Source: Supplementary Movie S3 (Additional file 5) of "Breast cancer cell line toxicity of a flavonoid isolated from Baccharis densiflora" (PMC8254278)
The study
The authors isolate three methoxyflavones from the Bolivian shrub Baccharis densiflora and test what they do to cultured human breast cell lines, concentrating on sideritoflavone and the JIMT-1 breast cancer line.

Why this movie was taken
It belongs to a set of three (control, 2 and 2.5 µM sideritoflavone) used to follow cell movement and cell number. JIMT-1 cells were seeded in 6-well plates in regular medium with serum, left 24 h to attach, then given the compound, here most likely 2.5 µM. They were filmed label-free in an incubator with a digital holographic microscope (HoloMonitor M4). There are no fluorescent markers; the printed colour scale runs from 0 µm (black) through purple and orange to 16 µm (white), apparently cell height or thickness. Single panel; scale bar 200 µm. Images were acquired every 5 min for 72 h; the file has 433 frames and no clock, so the interval between movie frames is uncertain.

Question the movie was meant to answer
How do the cells move, and how does their number change, over time in the presence of the compound?

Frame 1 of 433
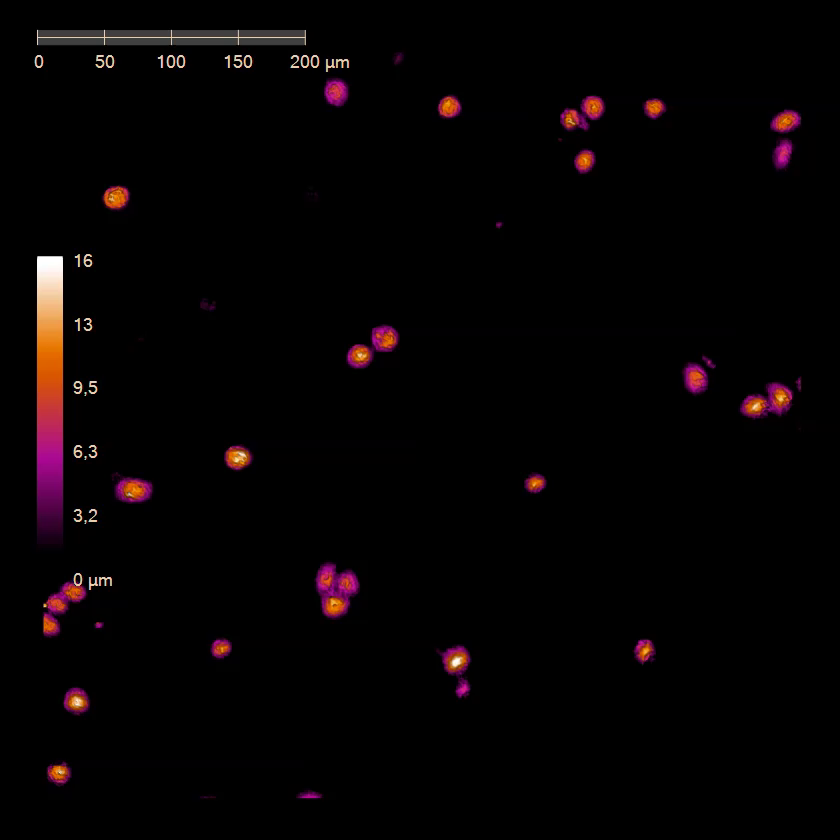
JIMT-1 cells come from a HER2-amplified human breast carcinoma that resists trastuzumab. In culture they normally grip the substrate through integrin adhesions, flatten, crawl by actin-driven protrusion and actomyosin contraction, and divide, with daughters often staying together as small epithelial islands. To divide, a cell rounds up, builds a microtubule spindle and splits. The experiment asks whether sideritoflavone, probably at 2.5 µM, slows this crawling and multiplication or kills cells. Contrast comes from the optical path through each cell, so apparent height reflects dense contents as well as true thickness.

At the start the population is sparse, with just under 30 cells, most alone and a few in pairs or trios that could be recent sisters or chance neighbours. Most cells are compact, about 15–20 µm across and 9–13 µm tall at the centre, with only a thin rim, so they are weakly spread despite 24 h of attachment. A few are more elongated, suggesting fuller adhesion. The tallest, near 16 µm, could be entering mitosis, poorly attached or dying, and one frame cannot separate these. Small, thin bodies are probably debris or cell fragments. With so much free space, crowding should not limit growth; no drug effect can be judged yet.

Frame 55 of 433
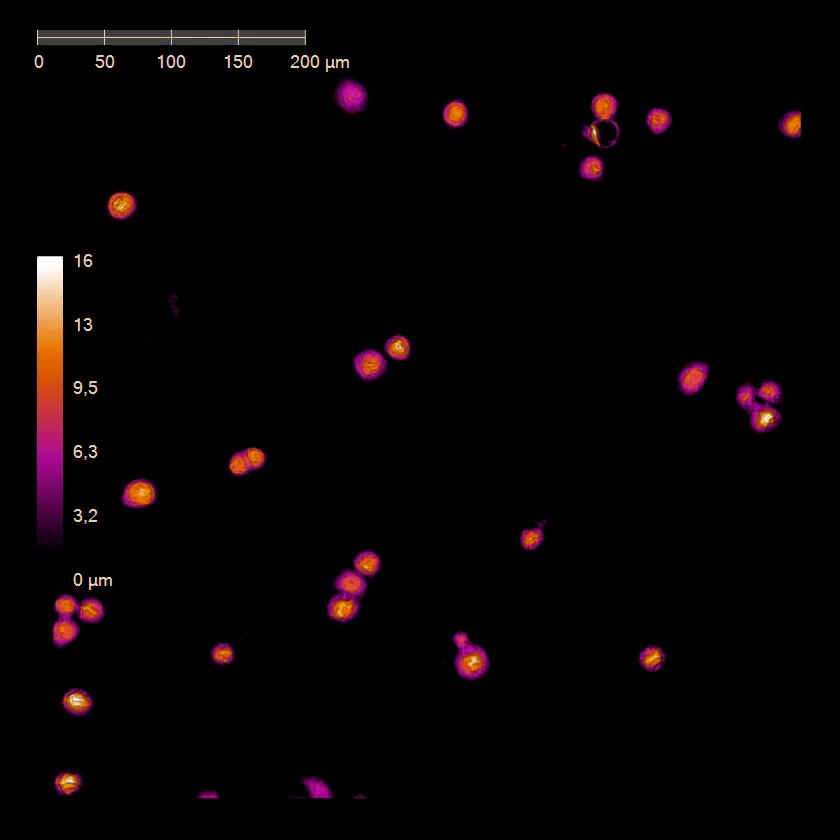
The JIMT-1 cells are still cycling, but slowly, with two divisions and one apparent death. A tall, isolated cell left of centre splits into two smaller daughters, which briefly separate and then press together. In the pair at the right, one cell becomes compact and dense, then divides. At least some cells can therefore still build a spindle and complete cytokinesis. Other tall cells stay tall without dividing, so height alone is a poor sign of mitosis here. The elongated cell at the left rounds up but does not divide.

In the upper group, one cell shrinks, then becomes a hollow ring with a dense crescent at one side. Probably its membrane has ballooned with dilute fluid as the cell died; a single death cannot be pinned on the compound.

Most cells barely travel and stay weakly spread. One lone cell moves about 40 µm, and a lower-left cell strays from its trio and returns, so motility persists. In the movie taken as the untreated control, cells step about as far per frame over the first frames (medians near 2.5–3 µm in both), so no slowing of movement shows at this stage.

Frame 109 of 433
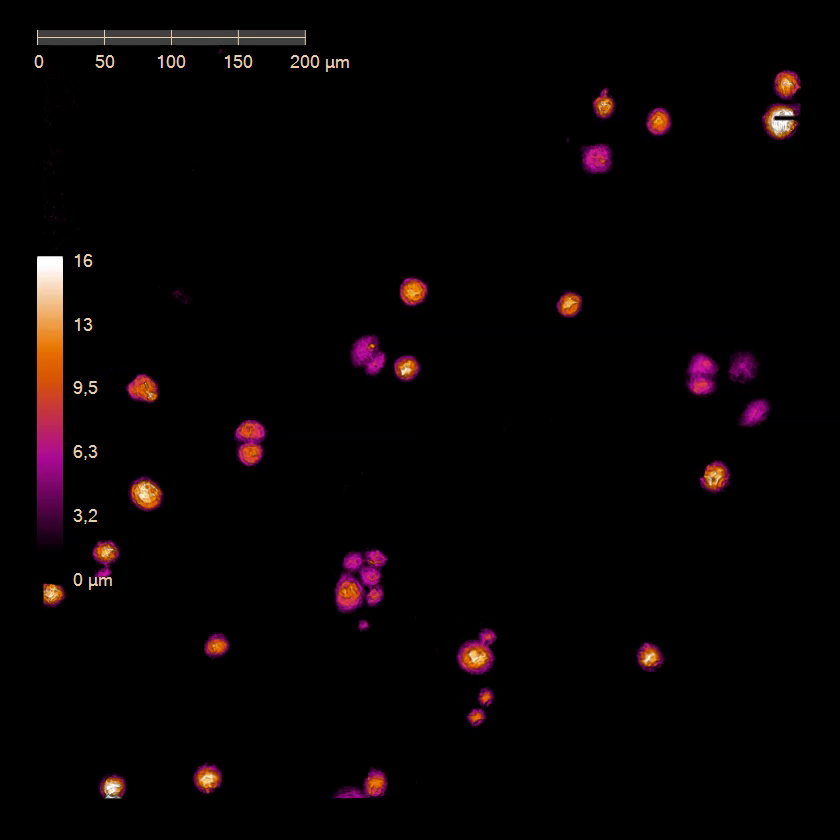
The JIMT-1 cells divide more often in this interval, but several divisions look irregular. The elongated cell at the right, which first rounds up, splits into two daughters that flatten side by side, so it was probably preparing for mitosis. In the central pair, one cell yields two unequal bodies that then flatten. Below it, the trio's two upper cells round up, and each splits into two small bodies within a few frames of the other; these turn thin beside the large cell, with one tiny fragment. Two neighbouring, perhaps sister, cells dividing almost together fits this best.

The large cell at the left stays round and tall without dividing and reaches about 25 µm across. It could be delayed in mitosis or simply weakly attached.

Adhesion is also loosening in places. The thin cell at the top rounds up and shifts about 150 µm. The lone cell at the upper left becomes ragged and blebbed, then travels a similar distance with no visible leading edge, which suggests drift after failing adhesion, or early death. The ballooned dead cell's hollow ring has collapsed. By now the untreated field holds about twice its starting number of bodies while this one stays near its own, so growth already looks lower here, although the dose is inferred and cells cross the field edge.

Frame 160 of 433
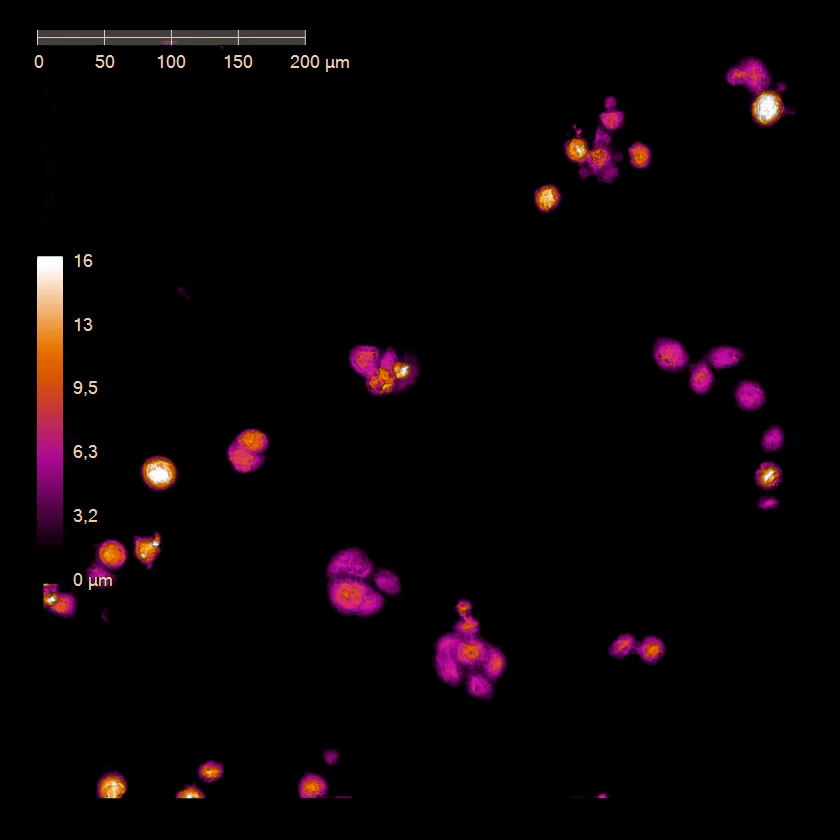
The JIMT-1 cells are now gathering into islands, and growth comes from aggregation as well as division. In the lower-central trio, the four thin bodies quickly flatten against the large cell and stay as a coherent patch, as viable daughters would. To its lower right, a large tall cell, met by small compact cells that drift in, abruptly breaks within a few frames into several small, unequal bodies. Multipolar division or failed mitosis would fit. With other arrivals these bodies then spread into a thin patch, so at least some probably survive as adhesion strengthens. The isolated cell farther right gives way to two thin daughters, so cleaner division continues. The ragged cell from the upper left reaches the left edge and splits into about three small bodies.

The paired daughters at the left stay in contact while pivoting around each other, so they move without dispersing. Lone compact cells still appear and vanish between frames, so drift confounds both migration and cell counts.

The large left cell remains tall and undivided, whereas untreated cells round up for about an hour before splitting cleanly. Roughly half the cells stand tall here, against fewer than one in ten in the untreated field. Treatment-linked mitotic delay is therefore likely, but weak spreading would look the same without a chromosome marker.

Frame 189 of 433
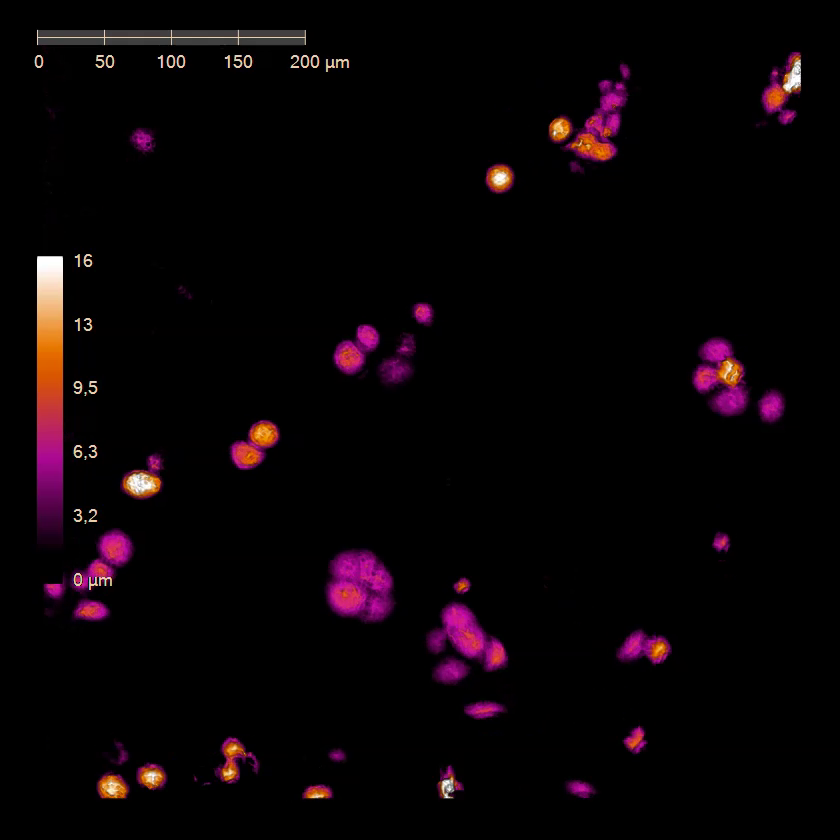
The JIMT-1 islands prove changeable: some tighten while others lose members. In the lower-central island, the large cell and the thin bodies beside it draw into a compact patch with visible borders, further supporting living daughters. The patch to its lower right loosens instead, shedding thin, elongated cells. The group above also comes apart, and its densest bodies are no longer distinguishable there, whether they flattened or detached.

In the right-hand island, the broad outer cell abruptly rounds up and becomes dense, then appears to shift about 45 µm to sit between its neighbours. Mitotic rounding would loosen adhesion this way, but early apoptosis could look similar, and no division follows yet. Near the lower edge at the left, a compact cell gives way to ragged, curved remnants, probably another death.

The tall left cell becomes oval yet remains undivided, making a normal mitosis still less likely. Loss and drift therefore accompany growth, so counting cells alone cannot measure proliferation.

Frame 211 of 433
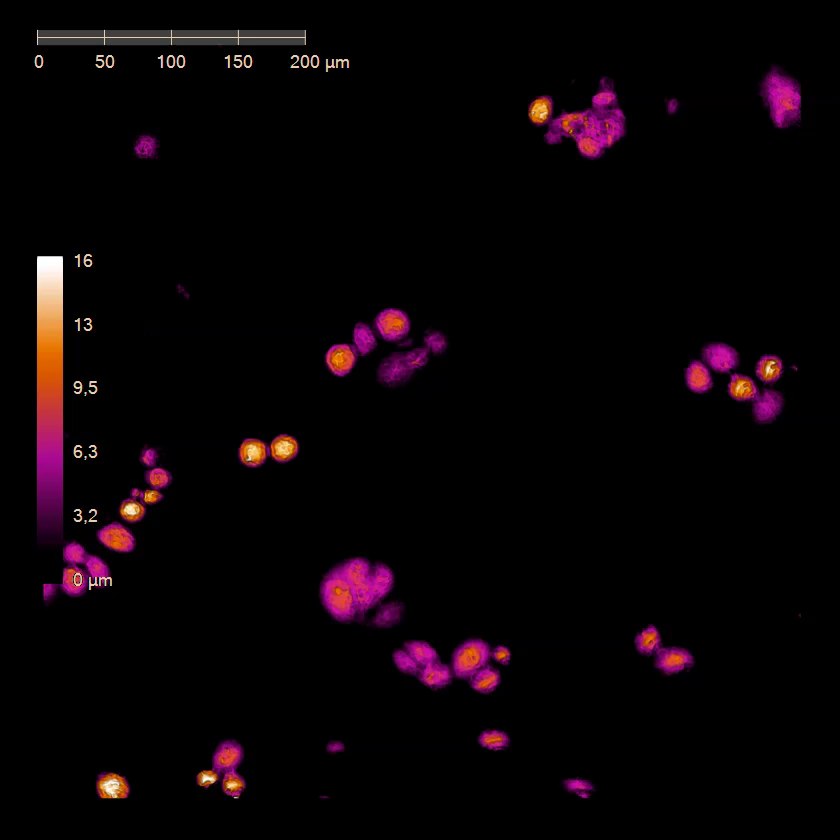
The tall left cell, rounded and undivided for so long, finally breaks up. It becomes a ragged, blebbing cluster, then several unequal, rounded bodies, one very dense. Death after prolonged mitotic arrest would fit, probably by apoptosis; chaotic multipolar cytokinesis remains possible, and flattening of the pieces would favour it. The ragged remnants at the lower left give way to three compact bodies, one of which enlarges and flattens, so my earlier call of death there is less secure, although a drifting neighbour may have joined them.

Rounding spreads without visible division. Both paired daughters become tall and dense while staying together, and in the right-hand island a second cell compacts while the count stays at five. Near-synchronous mitotic entry or weakened adhesion could explain this.

Adhesion also recovers: a round cell from near the upper island travels about 135 µm without a leading edge, probably drifting, then flattens beside the central group. The large lower-central island stays mostly coherent.

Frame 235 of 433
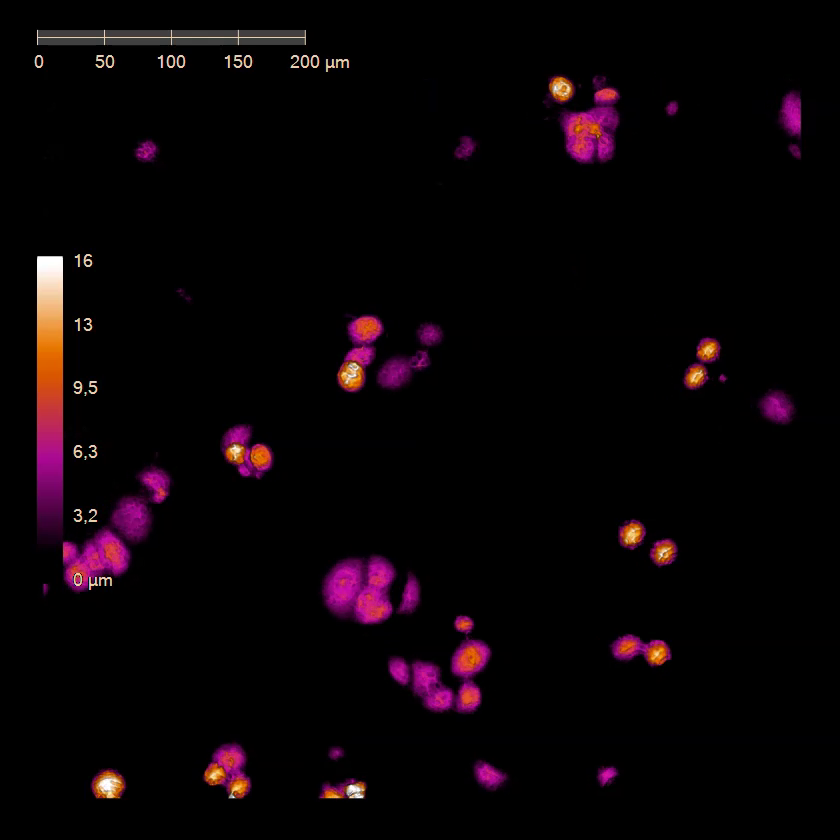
The two paired daughters, rounded and dense at the left, leave this state almost together. One develops a sharp line between two halves, as in cytokinesis, while the other breaks into several small pieces. Within a few frames they form a cluster of one thin, flattening body, two compact cells and small fragments. Near-synchronous mitosis in sisters, one probably multipolar or dying, would fit; blebbing death of both remains possible.

The very dense body from the formerly tall left cell flattens into a broad, thin cell. That weakens my preference for death: at least part of that cell seems to have survived abnormal mitotic exit, if tracking is right. Smaller pieces stay irregular.

Adhesion fails in the right-hand island. Four cells become compact and dense without dividing, and one pair moves off about 130 µm together, probably drifting, leaving the flat cell behind. The large lower-central island, by contrast, stays spread with clear cell borders, shedding only a thin edge cell.

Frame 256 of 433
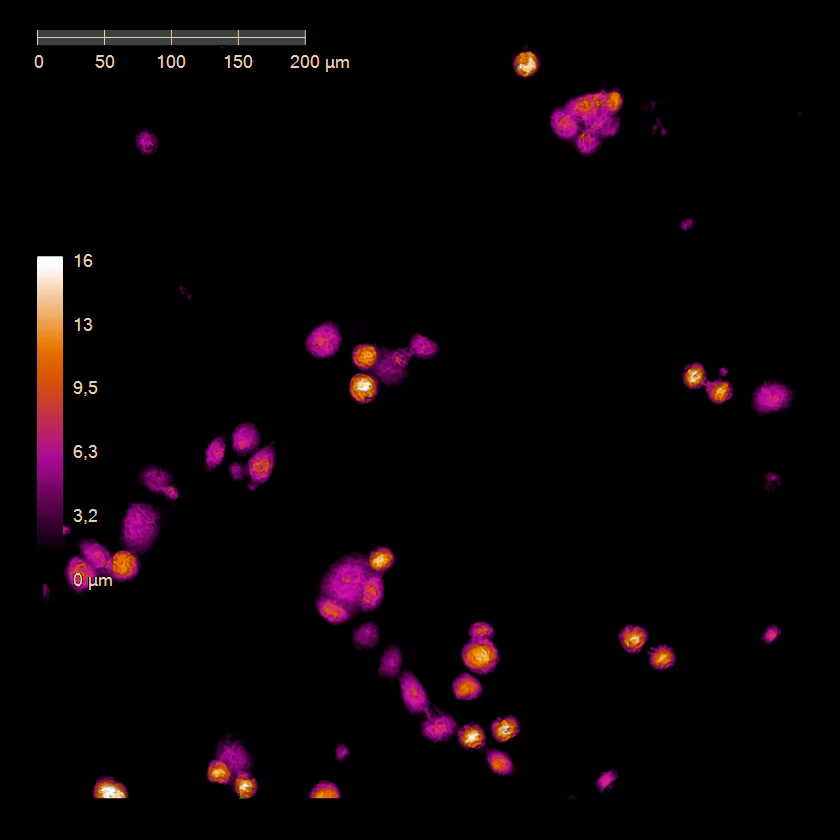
The trio of bodies left by the two paired daughters is settling into living cells. By the end three have separated, flattened and become tapered or oval, with only small fragments beside them. That makes death of both daughters unlikely and favours division of at least one, though the fragments still suggest something irregular.

Rounding continues elsewhere without cytokinesis. In the large lower-central island, one cell contracts into a dense ball at the edge while its neighbours stay spread. In the central group, a thin cell rounds up as the adjacent denser one moves off and flattens, so weak spreading is reversible here.

The dense pair that left the right-hand island travels about 180 µm to join the lower chain, still together, while another dense pair mainly pivots in place. Such unequal movement argues against a uniform current sweeping the dish. Local drift of loosely held cells remains possible, but so does active, bleb-driven migration, so I would weaken my earlier preference for drift.

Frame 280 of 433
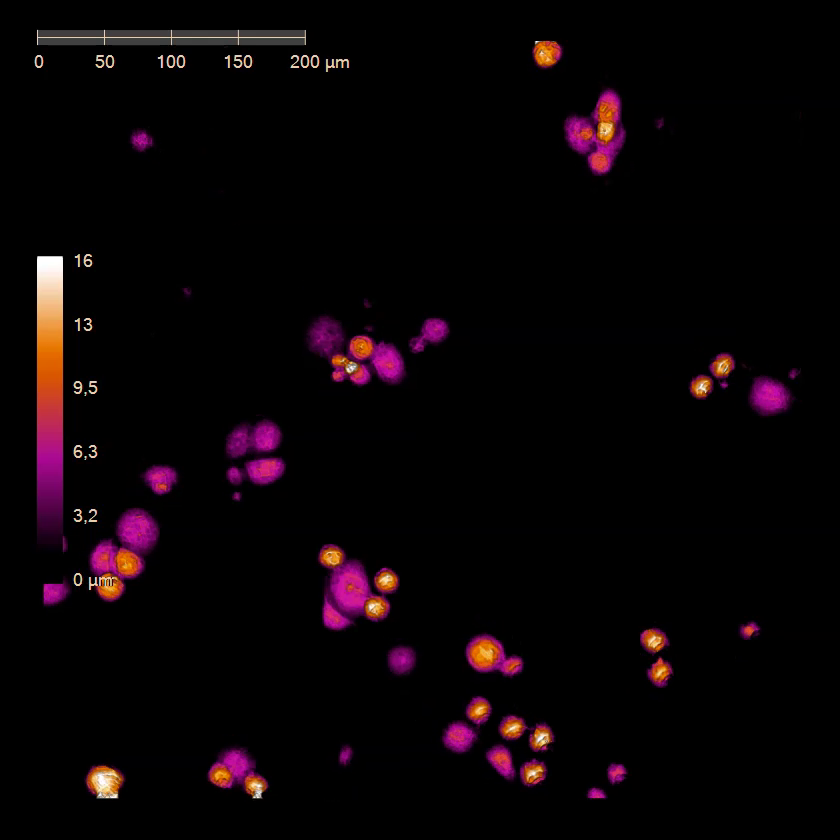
The large lower-central island loses much of its spread margin: two more edge cells contract into dense balls within a few frames of each other, joining the one that was already round, while the large flat cell keeps its area and a thin neighbour joins it from below. As they round up the island rotates, so the balls end up on different sides. All three stay beside it without splitting, so retraction from weakened adhesion now looks more likely than normal mitosis, though mitotic delay remains possible. An elongated cell in the lower chain also rounds up, and the dense pair at the right pivots without respreading.

In the central group, the densest cell stays intact for most of the interval, then extends a ragged lobe and breaks into several unequal bodies, one very dense. Apoptotic blebbing or chaotic multipolar division would fit; if pieces flatten later, division gains support.

The three cells from the paired daughters gather, spread and press along straight borders, strengthening the case that they are alive. Adhesion is therefore failing in some cells and recovering in others. Early in this interval about three cells in ten stand tall here, against very few in the untreated field, which points to the compound, although the dose is inferred.

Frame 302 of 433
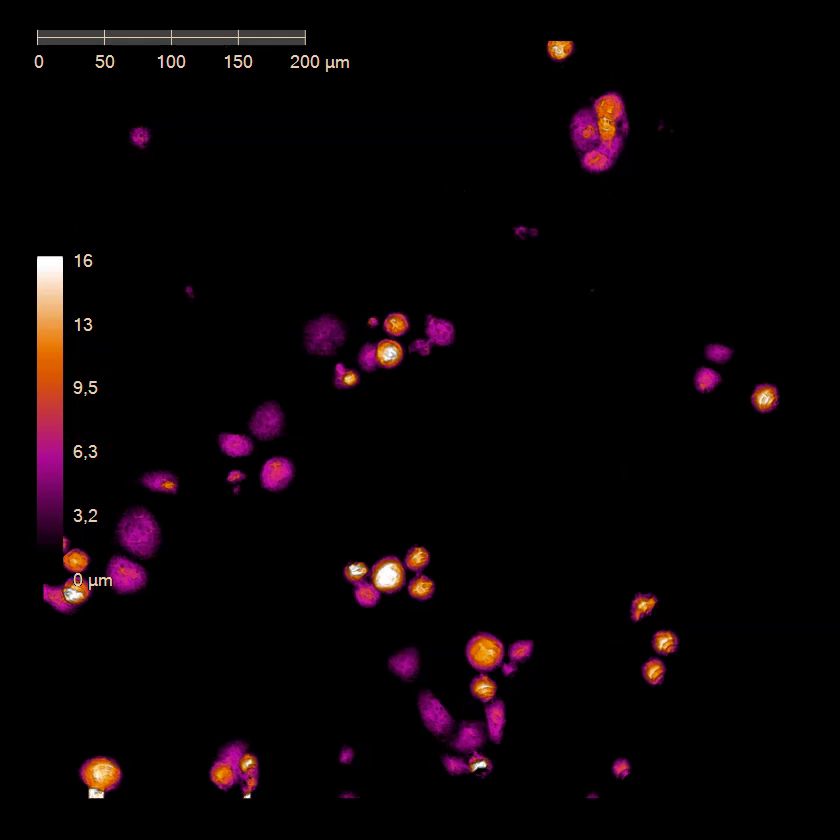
Several large JIMT-1 cells now round up, probably to enter mitosis. The broad right-hand cell does so first. The large flat cell of the lower-central island and a broad cell in the central group follow, all staying close to where they were spread. Their abrupt change from thin to very dense fits mitotic rounding, although none has divided and the cause remains unproven. The three dense balls around the lower-central cell are still undivided.

At the right, one of the two long-rounded cells becomes ragged, then yields two small bodies that flatten and persist. This makes delayed mitosis, rather than weak adhesion alone, more likely for that cell. Its dense partner leaves, travelling about 165 µm to join the pair below.

In the lower chain, several thin, elongated cells now occupy the place of dense ones, so adhesion probably recovers there, though drifting neighbours blur identities. The broken central cell's pieces give mixed evidence: one thin body may be a surviving daughter, while others stay compact.

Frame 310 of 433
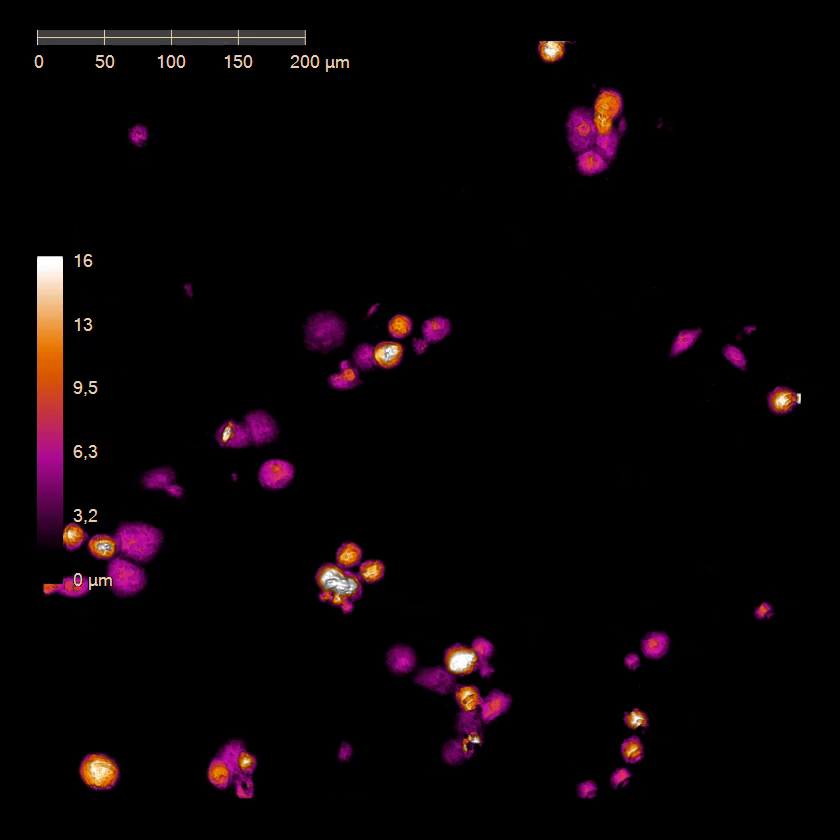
The large rounded cell of the lower-central island abruptly loses its smooth shape. It breaks into ragged lobes within a frame, then gathers with its neighbours into a very dense, irregular mass edged by small fragments. A failed or multipolar mitotic exit would fit, as would apoptotic blebbing; the mass is too optically dense for its height to be trusted, and no clean pair of daughters forms. Two of the older dense balls beside it stay round and undivided.

At the right, the ragged cell above the dense pair stretches, then yields one larger, flattening body and one much smaller one. That suggests very unequal cytokinesis, or shedding of a large bleb by a surviving cell. The two daughters farther up become spindle-shaped and separate, so they are re-adhering, which strengthens the case that their parent was delayed in mitosis but divided.

The rounded cell in the lower chain becomes denser without splitting. In the left trio, a compact fragment moves onto a thin cell's edge, probably sticking there; engulfment cannot be shown.

